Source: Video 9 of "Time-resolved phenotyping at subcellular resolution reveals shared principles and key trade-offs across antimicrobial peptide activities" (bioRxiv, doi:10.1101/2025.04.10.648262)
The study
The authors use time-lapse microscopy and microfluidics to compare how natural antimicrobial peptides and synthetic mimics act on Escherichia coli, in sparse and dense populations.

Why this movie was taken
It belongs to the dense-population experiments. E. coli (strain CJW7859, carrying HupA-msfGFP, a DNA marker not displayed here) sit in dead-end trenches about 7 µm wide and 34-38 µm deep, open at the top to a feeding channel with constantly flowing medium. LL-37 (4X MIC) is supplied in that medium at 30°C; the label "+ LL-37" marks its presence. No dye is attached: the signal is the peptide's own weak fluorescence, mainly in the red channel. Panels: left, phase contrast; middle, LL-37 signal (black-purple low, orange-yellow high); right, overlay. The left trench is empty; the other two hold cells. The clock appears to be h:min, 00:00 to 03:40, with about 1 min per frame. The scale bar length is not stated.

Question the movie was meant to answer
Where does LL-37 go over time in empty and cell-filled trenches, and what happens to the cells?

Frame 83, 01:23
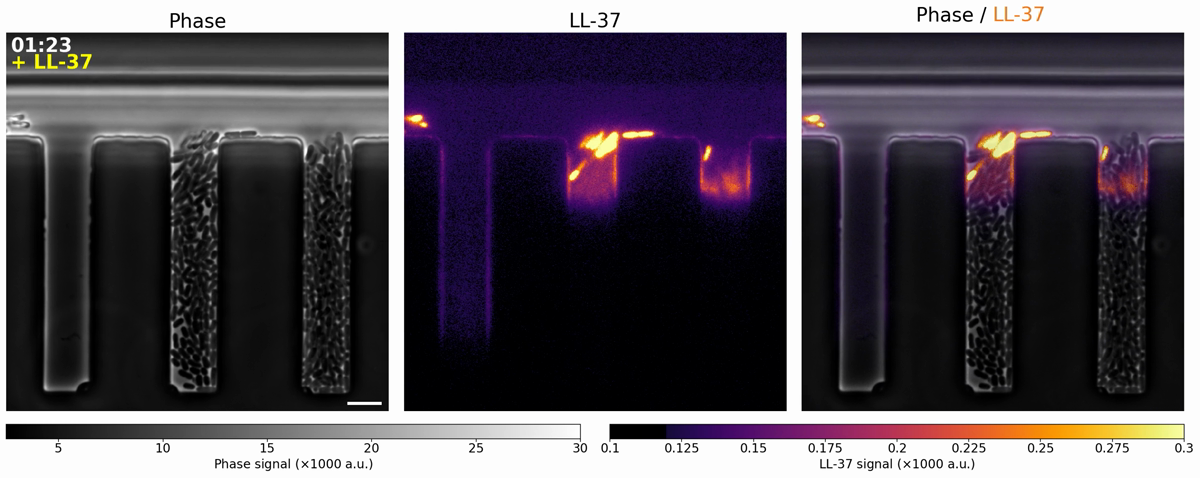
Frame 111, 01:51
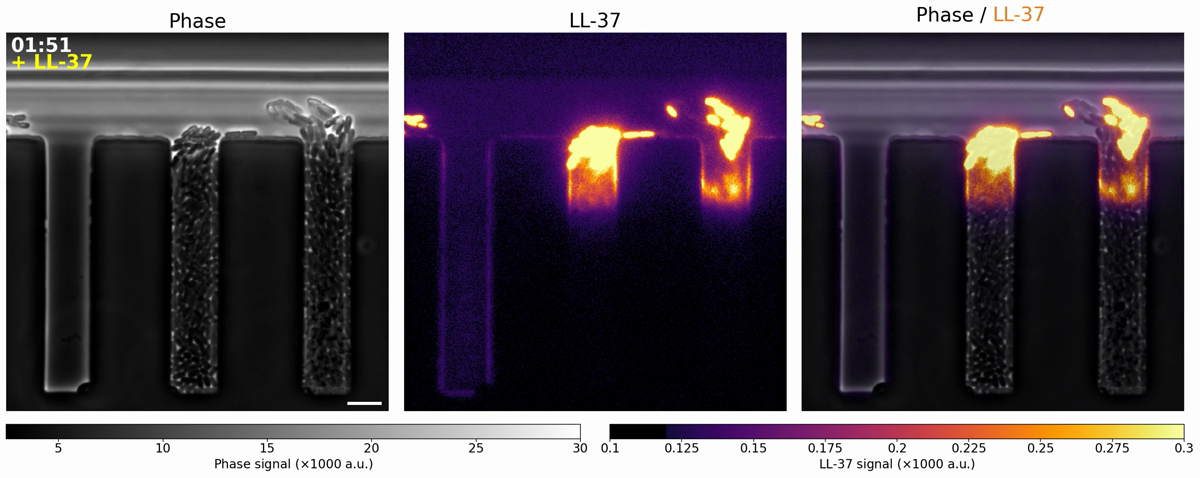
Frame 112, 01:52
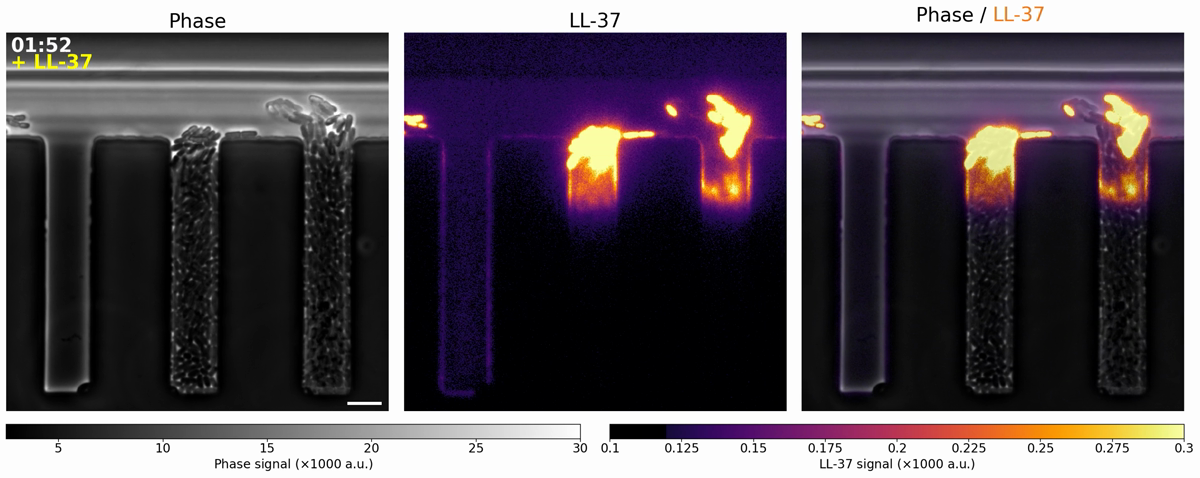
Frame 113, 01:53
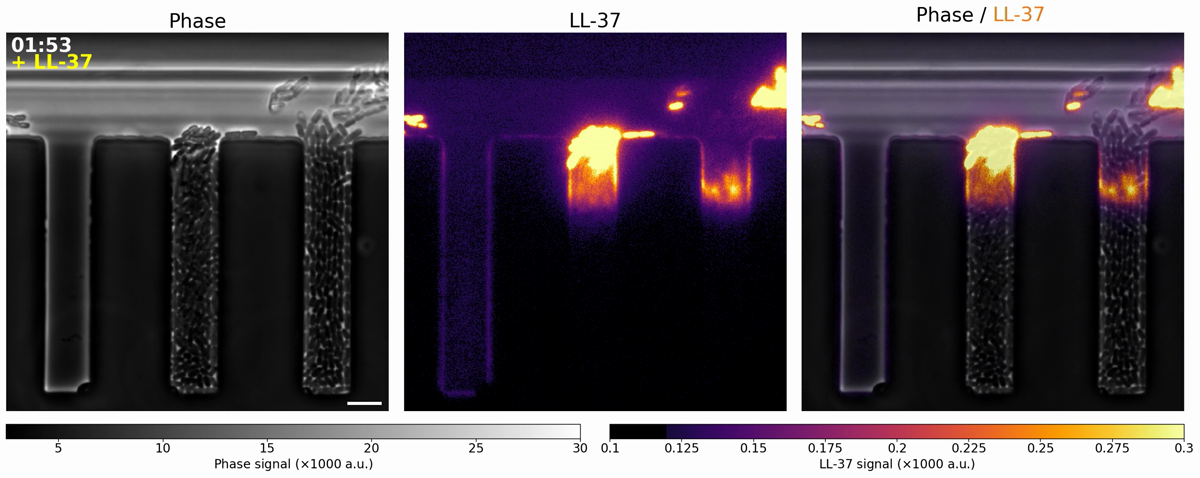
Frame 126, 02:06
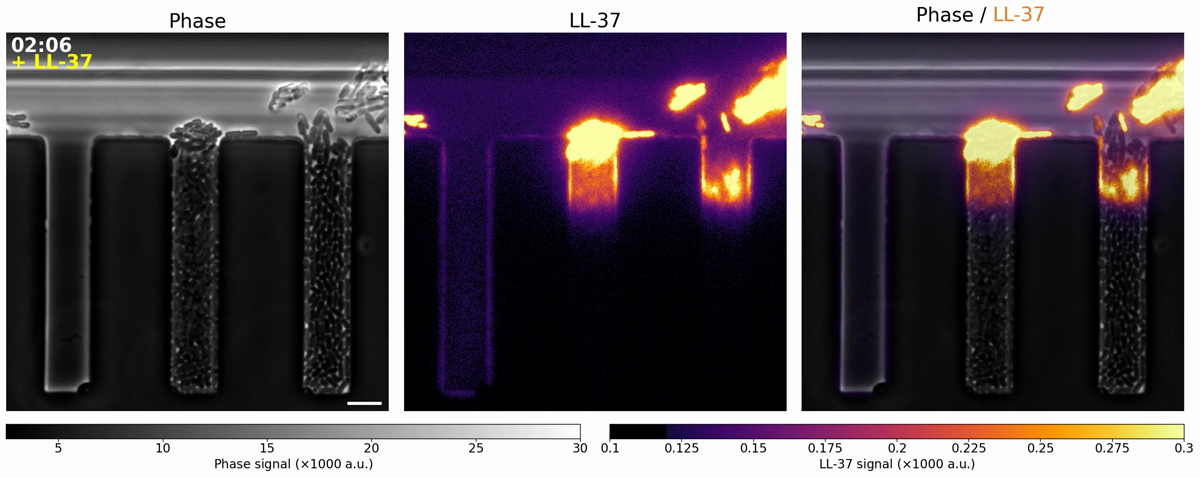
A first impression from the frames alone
The front stalls even while the columns are jammed, so outward cell transport cannot be what holds it. Seen: LL-37 runs into the occupied trenches by about 01:09 and then stays near one-third depth, while the front in the empty trench goes on to the floor. Between about 01:25 and 02:06 the middle column barely slides outward, yet its front still does not advance. A fixed number of binding sites should fill, letting the front creep on as it does in the empty trench. Inference: either the sink is very large (flooded cells or deposit) or it is continually renewed. Two renewing sinks are worth testing: new binding sites made by growing cells, and destruction of the peptide by living cells. Known from other work: the E. coli outer-membrane protease OmpT can cleave LL-37. Steady removal during diffusion would give a penetration depth that hardly changes with time, plus a dim tail like the one fading out near half depth.

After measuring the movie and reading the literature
Stalled peptide front leaves signal where cells left
The antimicrobial peptide LL-37 nearly stops about a quarter to a third of the way into both trenches packed with bacteria, and most of the glow at that line stays in place when the cells slide past it; in the one case where an area was visibly emptied of cells, the glow was still there.

What could not be tested comes first: there are no killed cells, ompT mutant, unclipped data or stain here, so the cause of the stall stays open.

LL-37 fed past trenches packed with E. coli nearly stops at about 10-11 um in 2 of 2 occupied trenches, while in the one empty trench it reaches the floor by about frame 92. The first reader saw this correctly, although the front settles at frames 83-86 rather than 69. The key control holds in one trench: from frame 95 to 126, middle-trench cells at the front move outward by no more than 1 um, while the half-level depth changes 0.3 um. The right column slips at frames 108-113. Outward transport alone is therefore not what holds the front.

The reader's next step is weaker. Binding sites had not filled: the band behind the front brightens almost linearly. The front also creeps; tail length rises from about 1 to 2 um in the middle trench, partly from glare. A constant tail, the suggested sign of steady destruction, is not seen. OmpT can cut LL-37, but nothing here tests it.

The unexpected point is what the front is made of. Near the mouth, whole cells light up and leave with the crust. Deeper lies a diffuse band with bright side walls that appears before most cells light up. Its pattern stays at zero shift over 5 of 5 column slips; 3 are clean, one has weak discrimination and one lacks a usable phase control. Between slips, cells move 1.3-2.4 um through an unmoved pattern. When the right column loses its top at frame 202, LL-37 stays bright in a patch that looks empty in phase: one event in one trench.

Several measurements go the other way. Band signal falls by about 3-17% at every slip. Early in the middle trench the pattern drifts outward 0.3-0.6 um with poor correlation. The shallow part of the cell-free patch fades. The displaced crust was recovered in only 1 of 3 slips. In Video 8 the SYTOX layer ends deeper in 2 of 6 trenches.

The paper states and plots the stall (Fig 5H, S8E) and attributes it to uptake inside cells. Intracellular uptake is known, and debris, vesicles and matrix are recognised sinks. In limited searches I found no report of a stationary LL-37 band that stays after cells leave.

Conclusion: the stall is real and already published; transport is excluded as sole cause in one jammed trench; renewal and proteolysis are undecided. Seen: part of the 'absorbed' signal stays when cells move. Inferred: it is bound to bacterial residue on the trench, which may be specific to this device.

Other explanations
(a) Outward cell transport alone holds the front: against, front cells moved at most 1 um in 31 min in the one fully jammed trench, and the front did not follow 5 of 5 slips. 0.05.
(b) LL-37 inside cells only (authors' wording): fits the outer crust and the small drops at slips; against it, the cell-free patch (1 event) and zero-shift patterns. 0.1.
(c) Proteolysis, e.g. OmpT: OmpT cleaves LL-37; untested here. The simplest prediction, constant tail length, was not met, but glare and build-up blur that test. Contributes 0.2; main cause 0.1.
(d) Sink renewed by growth: cells below keep compacting; not isolated. Contributes 0.3.
(e) Glare, drift or a device/illumination edge: glare inflates the tail, but the empty trench has no stop at 10 um, drift is 0.2 um, and the front shifts at most about 0.3 um (level 0.15) when the large outer crust leaves at f211. 0.05.
(f) Thin ghosts or lysed envelopes stuck to glass: patch texture is no higher than in the empty trench, yet thin remnants are not excluded. 0.15, a form of deposit.

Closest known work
Nearest opened: the source preprint: same stall, read as uptake inside cells. Left as new: part of the signal at the stall line stays when cells move or leave. PMC6298785 (Snoussi 2018, passages opened): growth-inhibited E. coli absorb and retain LL-37 and spare others; dilute cultures, intracellular. PMC6338858 (Zhu 2018, passages opened): about 10^8 LL-37 per cell, kept through 80 min rinse; intracellular. PMC12467774 (2025 review, passages opened): debris, vesicles and matrix as peptide sinks, so non-cellular sinks are known in general; no stationary band in a trench in the passages read. PMC3853201 (passages opened): OmpT cleaves LL-37 in pathogenic E. coli; not this strain or device. Abstracts only: PMC3724500, PMC3572637, PMC3789753, PMC11580401 and PMC13384500, PMC12918999, on DNA, vesicles, LPS condensates or LL-37-nucleic acid complexes; none of these abstracts describes a fixed LL-37 layer.

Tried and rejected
Front by fixed threshold alone: brightening moves it, so half-level and tail length were added. Mean threshold for the empty trench failed at the display floor; fraction of lit pixels worked. Slip distance from phase: inconsistent weak peaks (r 0.3-0.5), not used. Displaced crust as positive control: clear in 1 of 3. Glare as the whole tail: rejected. Cell-shaped texture in the band late in the movie: correlations of magnitude 0.26 or less, but clipping limits this test. SYTOX movies as a test of a DNA deposit: dose, temperature and strain differ, not used.

